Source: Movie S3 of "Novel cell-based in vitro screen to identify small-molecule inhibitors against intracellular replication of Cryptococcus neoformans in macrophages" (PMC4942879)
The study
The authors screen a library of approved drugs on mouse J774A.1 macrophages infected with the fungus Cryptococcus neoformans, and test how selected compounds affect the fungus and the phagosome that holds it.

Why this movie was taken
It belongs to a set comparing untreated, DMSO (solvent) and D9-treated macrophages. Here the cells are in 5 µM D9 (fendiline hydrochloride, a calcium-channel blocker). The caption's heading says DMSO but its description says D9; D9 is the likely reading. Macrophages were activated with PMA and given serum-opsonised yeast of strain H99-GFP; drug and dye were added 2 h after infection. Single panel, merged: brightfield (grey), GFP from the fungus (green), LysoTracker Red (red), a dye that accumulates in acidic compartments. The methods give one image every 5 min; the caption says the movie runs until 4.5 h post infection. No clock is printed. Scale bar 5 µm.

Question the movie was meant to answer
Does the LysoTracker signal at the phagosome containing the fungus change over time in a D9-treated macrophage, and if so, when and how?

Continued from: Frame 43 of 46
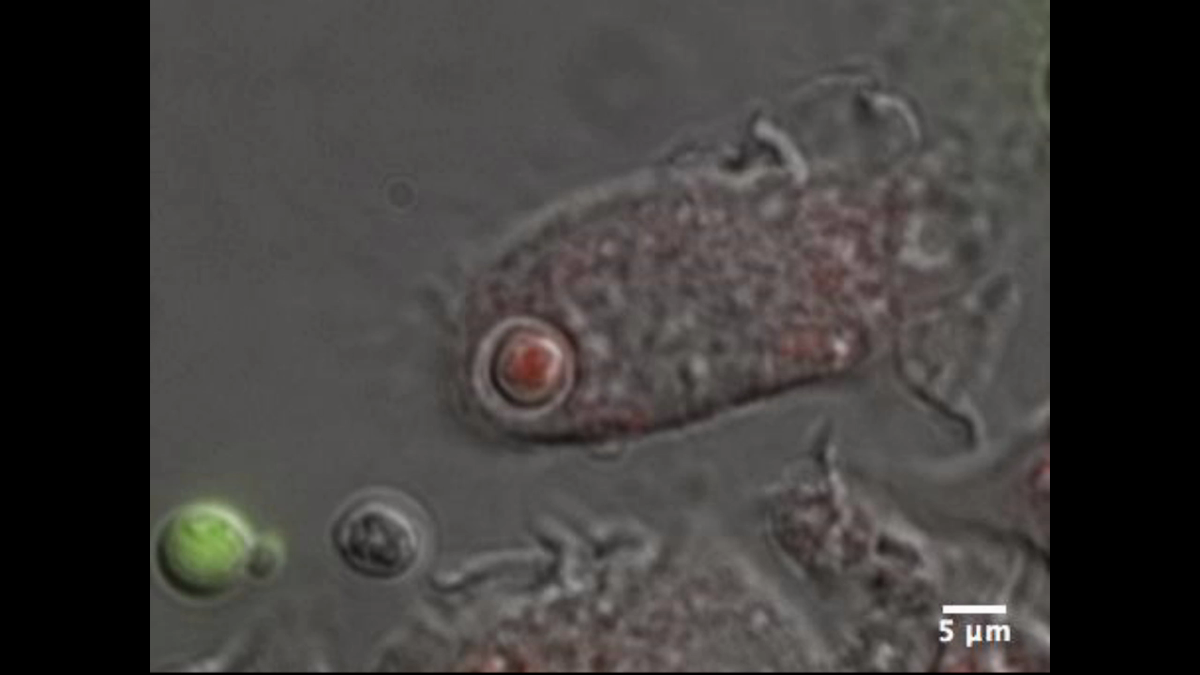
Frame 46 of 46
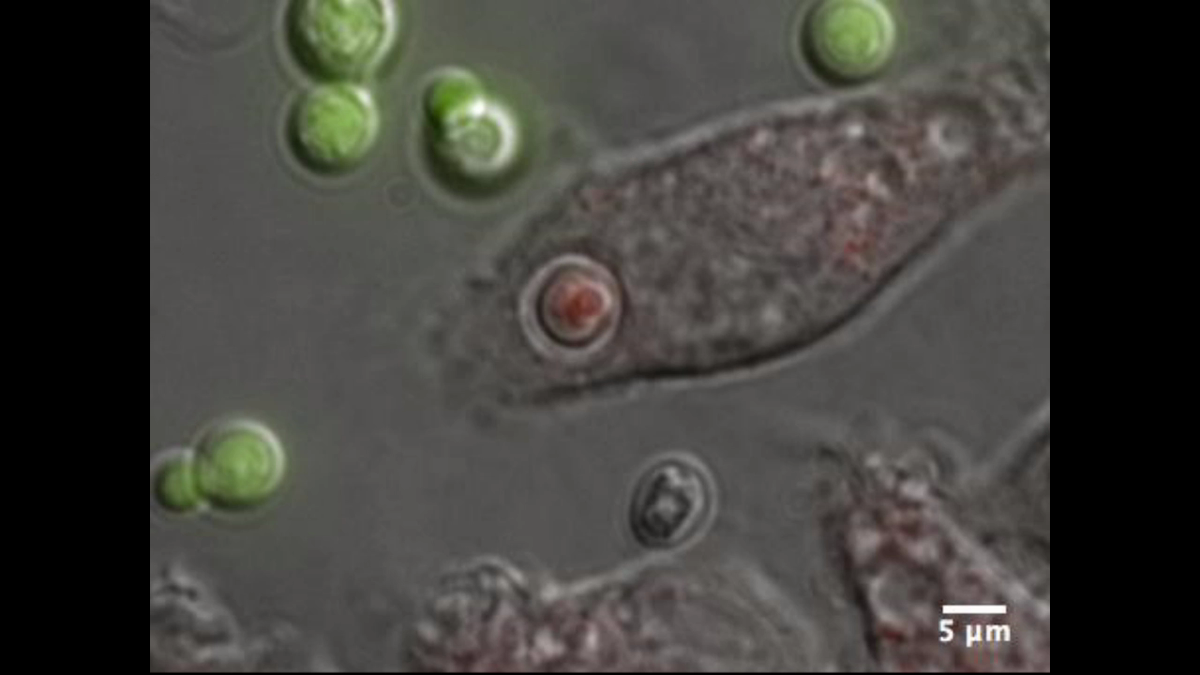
The macrophage pulls its cytoplasm forward while its rear margin stays adherent. The phagosome advances about 5 µm in the first five minutes and then nearly stops, leaving a thin sheet near the old rear margin. The ruffled front rounds up, then re-extends as a tapered process, probably through alternating contraction and actin assembly.

Acidic vesicles briefly flank the phagosome, then thin out there while remaining concentrated toward the front, again without a ring. The engulfed yeast ends dye-dominated, round and unbudded, with the dye drawn into a core about 3.4 µm wide inside an outline that has kept its size. Its change was early and had two steps, if frames are 5 minutes apart: GFP collapsed at about 15 minutes, then LysoTracker built up to most of its final level by about 55 and persisted, fading only slightly. This fits an acidified, non-replicating yeast, but damage-related dye binding remains possible. Engulfed yeasts in the companion untreated and DMSO movies stay GFP-positive and do not fill with dye, so the change is not routine, but one treated cell cannot credit fendiline.

Outside, paired GFP-positive yeasts of unequal size are probably mother and bud. The granular body stays unlabelled and uncaptured.

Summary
The macrophage holds one *Cryptococcus* yeast in a phagosome, which normally acidifies through V-ATPase and lysosome fusion. At 5 min per frame, the yeast starts GFP-bright and loses about 70% of that signal by about 15 min, most of it in one interval. LysoTracker then builds up over its body, mainly between about 30 and 55 min, and is on a plateau by 55–100 min. It stays dye-dominated, round and unbudded to the end, about 225 min, with only slight fading while the dye draws into a central core. Most likely the phagosome acidified and the yeast lost control of its internal pH, but damage followed by dye binding fits too. Acidic vesicles crowd one side of the phagosome near 90 min, disperse by 100 min and gather briefly again later; no fusion is resolved. Meanwhile the macrophage repeatedly ruffles, elongates and contracts, carrying the phagosome with it but capturing no further yeast. Elapsed times are provisional: 46 frames at 5 min exceed the 2.5 h between drug addition at 2 h and the stated 4.5 h end, and the control movies have 62 frames.

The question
Answered for this cell, not for the drug. Frame 1 shows GFP without a dye ring; frame 4 shows the GFP collapse with dye barely above the surrounding cytoplasm; frames 7–12 show the main dye rise; and frames 21–46 show it persisting. The rise remains after the GFP contribution is subtracted, so it is not just unmasking, and cytoplasmic vesicle label does not rise with it from frame 9, so later dye loading is an unlikely cause. The label lies over the yeast body, however, and label around the rim is patchy and transient, so phagosomal acidification is inferred. In the DMSO movie the engulfed yeast keeps its full GFP throughout and gains no lasting dye, even though acidic vesicles crowd its phagosome early on; in the untreated movie a cluster of engulfed yeasts also stays GFP-positive and fades only modestly. This fits an effect of D9 and makes ordinary bleaching a poor explanation. But each movie follows one macrophage, the control yeasts differ in number or size, and in other work some *Cryptococcus* phagosomes acidify without drug [PMC9538179], so D9 cannot be shown to have caused the change.

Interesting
First, GFP collapses (frames 3–4) before the dye rises (frames 7–12). This order suggests sudden membrane failure or acid quenching first and dye entry later. I am confident of the order, not its cause. In another yeast, *Candida glabrata*, heat-killed cells end up in acidified phagosomes while live ones do not [PMC4006850], so death could come before acidification here. A pH-stable fluorescent protein, a viability dye and bafilomycin would separate these.

Second, LysoTracker enters or binds the yeast itself and narrows from about 4.4 µm wide (frame 26) to about 3.4 µm (frames 33–46) while the yeast's outline keeps its size. This could be the fungus's own acidic vacuole, shrinking cytoplasm or damaged material, and focus may contribute; I am unsure which. Confocal sections with a fungal vacuole marker, and dye tests on live and killed yeast at set pH, would help.

Third, unlabelled refractile vesicles repeatedly appear beside ruffles. Macropinosomes are moderately likely, perhaps promoted by PMA; fendiline-induced swelling or lipid droplets remain possible. Fluorescent dextran, a neutral-lipid dye, and cells without PMA or fendiline would test this and show whether the vesicles later acidify.

